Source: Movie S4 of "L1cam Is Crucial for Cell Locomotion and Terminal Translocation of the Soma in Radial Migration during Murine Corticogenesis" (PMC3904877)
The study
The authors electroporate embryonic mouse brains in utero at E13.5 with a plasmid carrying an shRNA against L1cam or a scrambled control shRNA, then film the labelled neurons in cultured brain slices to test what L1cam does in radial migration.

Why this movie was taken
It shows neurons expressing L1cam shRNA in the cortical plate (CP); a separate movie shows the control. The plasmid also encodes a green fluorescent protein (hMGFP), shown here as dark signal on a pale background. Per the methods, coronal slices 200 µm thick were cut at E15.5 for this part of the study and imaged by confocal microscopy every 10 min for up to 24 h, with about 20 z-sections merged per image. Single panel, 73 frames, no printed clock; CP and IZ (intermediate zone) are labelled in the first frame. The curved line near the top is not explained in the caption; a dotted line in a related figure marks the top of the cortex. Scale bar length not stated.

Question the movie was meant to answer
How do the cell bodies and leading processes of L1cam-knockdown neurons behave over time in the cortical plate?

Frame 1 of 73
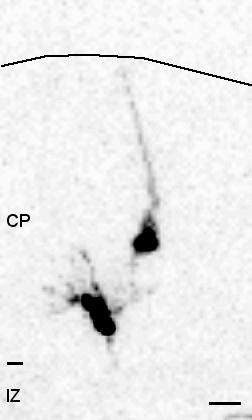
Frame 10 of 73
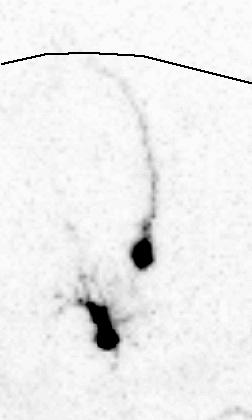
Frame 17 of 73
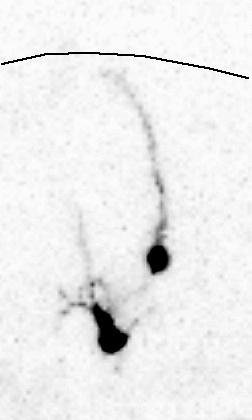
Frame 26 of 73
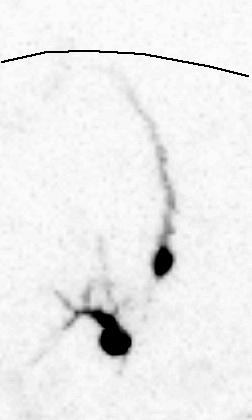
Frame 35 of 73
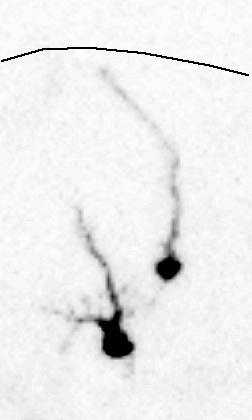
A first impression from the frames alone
The leading process reaches the top of the cortex, but the soma never advances and ends deeper. Frames: the tip is at or near the drawn surface for most of about 12 h. The soma changes shape repeatedly but gains no height and slowly settles deeper, so the process ends longer than it began. Established: when a neuron's tip reaches the marginal zone, the process normally shortens and the soma is drawn up. Inference: reaching the top is separated here from shortening and pulling, so the defect may lie in anchorage or force transmission and not in outgrowth or polarity. Another reading is that this cell has stopped migrating and is differentiating in place, so its process becomes an apical dendrite while the tissue grows around it. Poor slice health is also possible.

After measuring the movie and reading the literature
Neuron nears brain surface but stays deep
In one L1cam-depleted neuron (1 of 1 that could be tested), the long front process stays near the cortex surface for most of 12 hours while the cell body never moves up, as the source paper already shows; its slow sinking is shared by the neighbouring cell and may be partly tissue movement.

A migrating cortical neuron normally ends its journey by fixing its leading tip in the marginal zone, shortening that process and drawing its cell body up. The first reader noticed that the upper L1cam-knockdown neuron seems to reach the top without being pulled up. In this one cell, the only one that can be tested, the pixels agree. Its soma went from row 240 to row 278 and never rose more than 5 px above its deepest earlier position. The traced process lengthened from about 180 to 242 px. The tip was within 16 px of the drawn line in 56 of 73 frames; in the other 17 it was further away or too faint to trace, so continuous attachment is not shown. In the one control cell of Movie S3 the soma climbed from depth 167 px to about 40 px.

The slow settling needs correcting. The lower neuron sank 43 px while the upper sank 38, and their detrended wobble correlates 0.52, above every shifted null. Step-by-step correlation is only 0.21, and background in the lower right columns moves only 5-9 px. The descent is therefore partly shared and its source unsettled. Some depth gain also comes from the line being redrawn higher. It should not be read as retreat of this soma.

The best explanation is failed or long-delayed terminal translocation, which is the authors' own. Figure 3B shows this very cell, with 0 h set when its tip reached the pia and a legend saying that the process did not properly retract. The Movie S4 legend says the neuron does not finish terminal translocation and settles deeper. The Discussion says the soma remained unmoved with a longer process and names retraction and cell body traction as what L1 supports; Figures 6 and 7 plot and draw this. Separating reach from pulling is thus already in print. The choice between anchorage and force transmission was not tested here or there. For Dab1-deficient neurons a similar separation is reviewed.

Some evidence cuts the other way. In Figure 5 every knockdown process shortens in the first hour, whereas this one lengthened from 178 to 193 px, so the cell may be atypical or timed differently. Some knockdown cells in Figure 6A move as far as controls. Soma area falls from 543 to 377 px, so poor health is possible, as is differentiation in place. Without rescue or further knockdown cells, L1cam loss as the cause in this cell is inferred. What is left beyond the paper is small, and interest is low.

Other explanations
(a) Differentiation in place, process becoming an apical dendrite as tissue expands: about 15%. For: lengthening with a static soma, shared descent, leading process known as future apical dendrite. Against: no clear branching tuft at the tip, soma far below the top; no markers, so untested. (b) Poor cell or slice health: about 12%. For: soma area falls from 543 to 377 px, the lower cell becomes beaded. Against: the lower cell grows a new long process; no fragmentation. (c) Other, including normal long pausing: about 8%. For: neurons are known to pause after the tip reaches the marginal zone. Against: 12 h compared with a published control mean of 4.0 h. Not exclusive of these: the tip may not be stably anchored, about 25% as contributor; for: 17 of 73 frames further than 16 px, some being tracing failures; against: 56 of 73 within 16 px. Pure stage drift or line redrawing cannot account for the lack of advance or the lengthening: under 5%.

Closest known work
Nearest: PMC3904877 (source, opened), same cell and same conclusion. What is left as new is only the 12 h lengthening and the descent shared with the neighbour, in one field. PMC7644909 (review, opened): somas pause after the tip reaches the MZ, then translocate; Dab1-deficient neurons extend into the MZ but fail to keep contact and rarely translocate; same separation of reaching and translocating, different gene, process often retracted. PMC5440592 (review, opened): stable leading process needed for nuclear translocation; leading process as future apical dendrite. PMC12524979 (opened at passages): Cdh6 knockdown slows migration with normal process length. PMC6927953 (opened at passages): NEUROD2 and terminal localisation; the passages did not show this behaviour. PMC11790904 (abstract only): process extension, membrane tension and somal translocation.

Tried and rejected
Two-dimensional phase correlation of background: errors mostly 0.8-0.98, discarded. One-dimensional profile shifts recovered an inserted 38 px shift as 39 px, but many bands fit zero shift almost as well, so tissue flow is unsettled. The IZ fibre does not visibly sink as far as the cells, but its identity over time is uncertain. Whole-frame drift rejected as full explanation because line and cells move in opposite directions. In S3 the line was misdetected in frames 37 and 42, and early tip depths suffer from low signal; not used. Soma shape change was seen by eye only. A conversion to microns was tried with two cross-checks that disagree.

